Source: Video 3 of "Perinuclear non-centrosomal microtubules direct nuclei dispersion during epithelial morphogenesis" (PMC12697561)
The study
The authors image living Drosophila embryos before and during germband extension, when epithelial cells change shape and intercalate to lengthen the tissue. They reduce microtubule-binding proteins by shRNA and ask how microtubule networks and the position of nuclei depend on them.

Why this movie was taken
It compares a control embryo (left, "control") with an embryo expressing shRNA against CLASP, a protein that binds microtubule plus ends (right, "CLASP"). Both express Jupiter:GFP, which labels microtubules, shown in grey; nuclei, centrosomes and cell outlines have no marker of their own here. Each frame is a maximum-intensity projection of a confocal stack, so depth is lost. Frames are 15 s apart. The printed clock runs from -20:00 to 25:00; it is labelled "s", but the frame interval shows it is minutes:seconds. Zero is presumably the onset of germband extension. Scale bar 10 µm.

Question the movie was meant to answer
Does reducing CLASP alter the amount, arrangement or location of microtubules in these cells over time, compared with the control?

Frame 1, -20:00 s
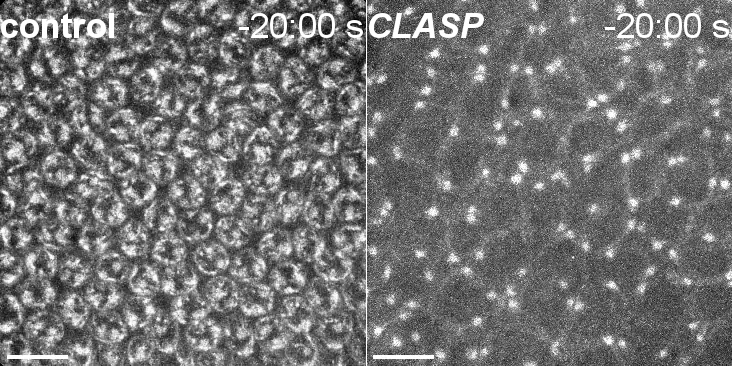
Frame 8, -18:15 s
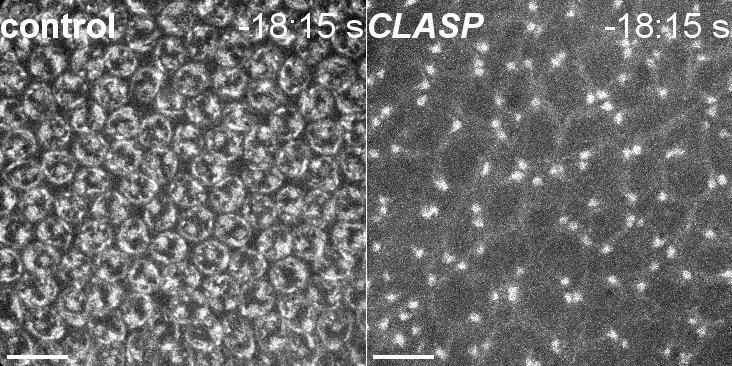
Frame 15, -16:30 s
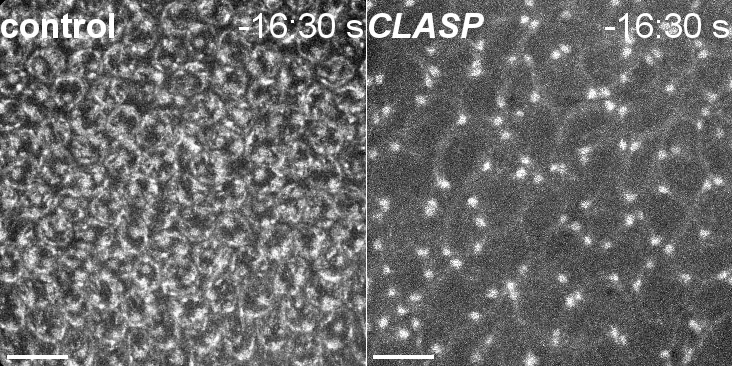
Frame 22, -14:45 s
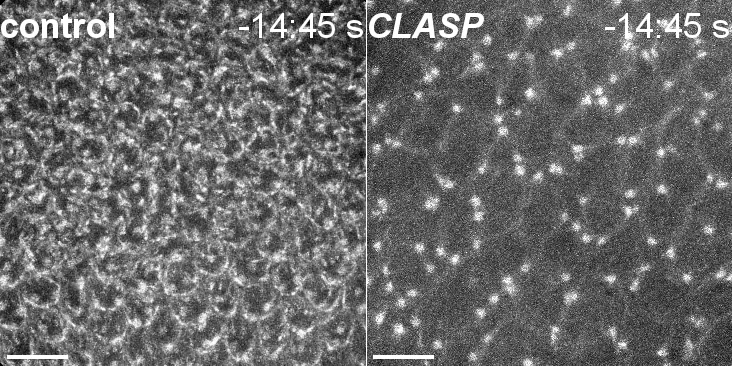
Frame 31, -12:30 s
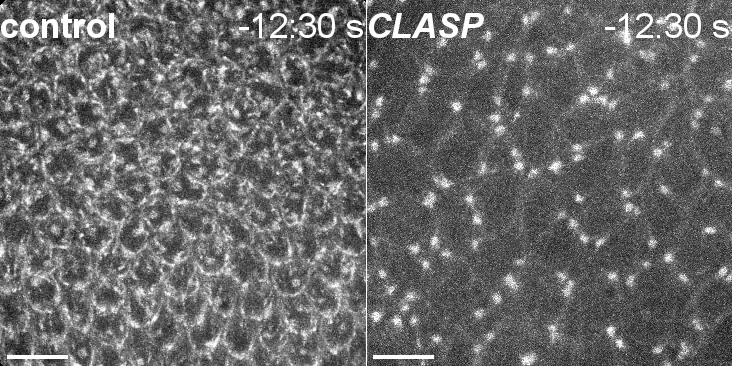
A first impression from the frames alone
Presumed centrosomes are about half as dense as in the control, unpaired, and gathered unevenly around wide contours. Seen: the depleted field holds about 100 Jupiter puncta, against roughly 180 bright patches in the same control area. Puncta are not paired more often than random scattering would give. Faint outlines enclose areas wider than control baskets, and one contour 12–13 µm across carries at least six puncta by -00:15. Established: a normal cycle-14 cell has two apical centrosomes, and fly CLASP serves the mitotic spindle. Inference: earlier syncytial division failure or nuclear fallout could have left fewer, larger cells with unequal centrosome numbers. The defect would then be inherited from before cycle 14 and not purely an interphase one. Later two rounded areas seemed to lie inside one ring of puncta, so neighbours sharing a border remain possible.

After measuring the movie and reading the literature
CLASP-depleted embryo has half the microtubule spots
In the one CLASP-depleted fly embryo filmed, bright microtubule spots that are probably centrosomes are about half as dense as in one control and one Patronin-depleted embryo from the first frame, and some still panels show fewer, broader nuclei, but one small panel with a true centriole marker shows no shortage and the cause was not tested.

The decisive tests are missing. No movie shows CLASP embryos before cycle 14, none marks DNA, nuclei or centrioles, and only one CLASP embryo was filmed. The one published centriole-marker panel I could count goes against the claim: Fig S4A insets hold 11 Asl spots in CLASP and 10 in control. These crops are small, chosen by the authors and sparse even in control, so they weaken the claim without settling it.

What is seen is a lower density of bright Jupiter spots. A shared detection rule gives 93-101 spots in the CLASP embryo at 10 of 10 times over 45 minutes, 198-203 in the control embryo at 4 of 4 early times, and 164-183 in Patronin-depleted tissue at 5 of 5 times up to -5:15. The deficit is present from the first frame. Patronin is a useful comparison because it too has few microtubules away from its bright centrosomes, although its count falls to 122 by the end and the gap narrows. Spot width matches Patronin's before extension, which argues against enlargement, but late control spots are narrower and the CLASP panel has different noise.

Other parts of the observation fare less well. Spots are slightly more paired than random in CLASP, and Patronin pairing is also weak. Spots are no more uneven than chance, though the regular lattice of control is lost. Wide contours are visible, but my size measurement failed its null, and without membranes the ring of spots cannot be assigned to one cell.

The paper's stills suggest the tissue itself is sparser. In one Fig 3F field per genotype I count by eye roughly 65-70 CLASP nuclei against 110-120; Fig 3D shows broad, lobed nuclei and Fig 4C wider cells. Combining embryos gives about two spots per nucleus, but Fig 3D shows only one to two in a section. I therefore favour, at about 60%, an embryo that began the stage with fewer nuclei and cells. The maternal driver permits this. Division failure, nuclear fallout, a missing cycle and ploidy are all untested.

I found no count or discussion of this in the passages read. The nearest paper I opened reports low-density blastoderms with larger nuclei in maternal haploid embryos; CLASP is a known centrosome protein. What remains new is a count in one embryo, useful mainly as a caution: compared groups may differ in cell and nuclear size. Counting nuclei, DNA and centrioles from cycle 10 would decide it.

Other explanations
1) Embryo-to-embryo variation: this CLASP embryo is unusual. For: 1 embryo filmed; Asl panel 11 against 10. Against: sparse nuclei or wide cells in other CLASP panels, whose embryo identity is unknown. About 15%.
2) Jupiter spots undercount centrosomes (weak or merged ones missed), with normal centriole number. For: Asl panel; visible clusters. Against: spot width equals Patronin's at -20 to 0 min; Fig 3F nuclei sparser. About 10%.
3) Scale or zoom mismatch. For: different noise texture, control late spots narrower (0.9 against 1.25 um). Against: Patronin spot width matches; figures with their own bars agree. About 5%.
4) Depth or focus: centrosomes outside the projection. For: z-range not given for the movie. Against: count flat for 45 min. About 5%.
5) Different region or stretched tissue. For: region not stated. Against: Fig 3F sparse at 0 min too. About 5%.
6) Broad nuclei reflect the apical collapse and rounding the authors report. Explains breadth, not fewer nuclei per area.
Within the best explanation, missing cycle, fallout and failed division with tetraploidy cannot be separated.

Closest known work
PMC5374399 (opened), nearest: in maternal haploid embryos, 3 of 9 entered the mid-blastula transition at lower nuclear density than control (control 26.5 per 1000 um2); nuclei fuse or are lost, and nuclear size rises as density falls. Same: sparse blastoderm with larger nuclei. Differs: other gene, haploid, nuclei and DNA measured directly. Left as new: only the halved Jupiter-spot density in one CLASP shRNA embryo at gastrulation. 
PMC8015252 (opened): fly CLASP (Orbit) lies at centrosomes in early embryos and is needed for centriole elongation in spermatocytes; no embryo cell or centrosome density. It cites the original Orbit/Mast papers (Inoue 2000, Lemos 2000), which I could not find or read, so an earlier report of sparse CLASP-mutant embryos is not excluded. 
PMC13197460, PMC10690056 (search abstracts only): syncytial mitotic failure from heat or Rab1 loss.

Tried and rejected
Automatic dark-disc detection locked to its smallest scale. Radial nuclear diameter failed its random-centre null. Panel-specific thresholds replaced by one shared rule. Control counts from the main movie rejected: baskets mimic spots, and frame 175 varies strongly with threshold. Legend nuclear counts dropped as support because they contradict each other between panels. Two scripts crashed and were rerun. Searches for the original Orbit embryo papers failed.

